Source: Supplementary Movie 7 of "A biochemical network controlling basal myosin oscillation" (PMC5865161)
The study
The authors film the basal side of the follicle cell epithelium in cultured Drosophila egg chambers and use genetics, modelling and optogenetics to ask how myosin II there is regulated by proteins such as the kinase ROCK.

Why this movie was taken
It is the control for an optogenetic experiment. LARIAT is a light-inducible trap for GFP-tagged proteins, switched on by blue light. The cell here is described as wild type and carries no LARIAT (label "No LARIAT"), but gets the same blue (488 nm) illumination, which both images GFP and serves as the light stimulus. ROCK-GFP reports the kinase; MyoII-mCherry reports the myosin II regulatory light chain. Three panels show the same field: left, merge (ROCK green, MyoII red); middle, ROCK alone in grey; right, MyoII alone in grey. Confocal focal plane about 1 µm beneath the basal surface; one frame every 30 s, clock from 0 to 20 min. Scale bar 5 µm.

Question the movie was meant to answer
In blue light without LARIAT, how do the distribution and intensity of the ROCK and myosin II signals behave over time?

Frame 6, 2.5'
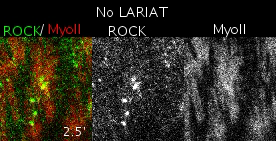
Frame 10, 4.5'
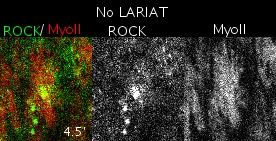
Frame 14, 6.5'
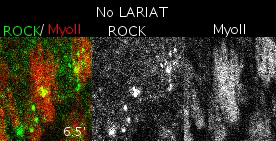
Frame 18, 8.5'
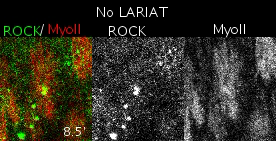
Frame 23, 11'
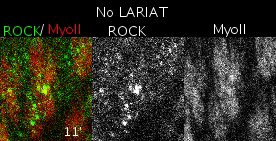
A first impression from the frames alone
Loose ROCK, not compact clusters, anticipates local myosin gain and loss. Seen: haze or grains of ROCK spread over a band before its myosin rises (central 3-4.5' and 12-13', upper-right 4.5-6.5') and thin before it falls. The compact central cluster stays through the 6.5' peak, the 10' trough and the 14.5' peak. Known: ROCK activates myosin when recruited by Rho1-GTP. Inference: haze may be the working cortical pool, while clusters are stored, inactive, vesicle-bound or saturated kinase. If so, total ROCK-GFP intensity or cluster counts would misreport contractile signalling. The lags (about 0.5-2 min) were read from few events in one field.

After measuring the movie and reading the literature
Spread-out ROCK rises before myosin, clusters persist
In this movie of fly egg-chamber cells, spread-out ROCK kinase rises before myosin in most bands while one bright ROCK spot persists, but a second movie favours the small bright ROCK structures instead, so it stays open which form does the work.

Whether only loose ROCK drives myosin cannot be told here: activity is not measured, the cluster core is clipped, and two movies disagree.

On the basal side of follicle cells, myosin II builds up and fades every several minutes. After correcting a 9.5-pixel field jump, loose ROCK leads myosin in 5 of 6 bands over frames 1-34, by 0.5-2.5 min, and beyond phase-randomised traces in 4 of 6. The lower-right band shows no lead. In the central band it holds for 2 of 2 pulses (r=0.93 and 0.97). The bands are neighbours in one field, and central haze predicts lower-left and upper-right myosin too (0.91, 0.78), so local, band-by-band control is not shown. ROCK outside the central band does not lead.

The one central cluster persists in all 41 frames, and its excess over the adjacent ring does not lead myosin. In favour of the first reader, haze gives the higher correlation in 5 of 6 bands, and its advantage over small bright ROCK excludes zero in two, central and upper-right. Against, small bright ROCK also leads in the central and upper-left bands (0.88, 0.79). A constant cluster plus halo accounts for some of the thresholded-area rise but almost none of the central top-hat rise. A late surge in the left band shows haze and compact ROCK together. In Movie 2, one independent cell, the ranking reverses: small bright ROCK 0.93 against haze 0.79, interval excluding zero. There ROCK tends to be grainier after myosin's peak, which is not significant.

The lead itself is a main result of the source paper (Fig. 2; flow in Fig. 4). Supplementary Fig. 7b,c, the figure for this experiment, shows what appears to be this cell and plots nearly flat ROCK cluster area beside two myosin peaks. I could not reproduce the flat trace from the movie, which without raw data says nothing against it. Forced LARIAT clusters lose function (Movie 8), but a trap is not a natural cluster.

My reading, about 60%, is one recruitment surge seen as haze and grains over a static, saturated spot. Idle clusters remain possible (about 20%). What is new beyond the paper is only a measured split that does not repeat, so the finding is mostly ordinary and already in print.

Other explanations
(1) Functional split: haze works, natural clusters are stored or inactive. For: persistent cluster; ring-subtracted excess does not lead; haze beats small-bright ROCK in 2 of 6 bands; Supplementary Fig. 7c flat cluster area; LARIAT-forced clusters lose function. Against: Movie 2 reverses the ranking; small-bright ROCK leads in the central and upper-left bands; core clipped; a LARIAT trap is not a natural cluster. Activity untested. About 0.2.
(2) The cluster is unrelated ROCK-GFP (vesicle, aggregate, junction). For: persists, drifts little. Against: halo strongest near it. No marker. About 0.12; compatible with the best explanation, so not exclusive.
(3) Focus, drift, bleaching or shared field-wide change makes the lead. For: jump and steps; haze of one band predicts other bands' MyoII. Against: a focus shift would act on both channels at once; outside-band ROCK does not lead; repeats in both central pulses and in Movie 2. About 0.08.

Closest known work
Nearest, opened: PMC5865161 (source). Same: ROCK leads MyoII by about 1 min, and cluster area does not follow MyoII in Supplementary Fig. 7c. Left as new: only the measured diffuse-versus-compact split, which disagrees between two movies. PMC5399299 (opened, passages): same tissue, medio-basal ROCK and MyoII oscillation; no haze/cluster split in passages read. PMC7008249 (opened, passages): Rok membrane residence time; a truncated Rok forms apical-medial aggregates; different tissue; no pulse-lag test in passages read. PMC4759631 and PMC11001887: found, not opened.

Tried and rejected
Global gain or bleaching (outside-band ROCK does not lead). Field jump (registered). Haze spill-over as the whole cause of compact cycling (explains part of area, almost none of top-hat). Merge green as unclipped readout (core still 14-55% clipped). Paper-like whole-field cluster rule (noisy, not flat). Wave spreading from the cluster (lags 1.5-2.0 min at all distances). Band-specificity of haze (not shown). My first claim that small bright ROCK predicts as well as haze in this movie (came out against it in 2 of 6 bands). Compact integrated intensity in a check overflowed in some bands. Searches gave no closer test.

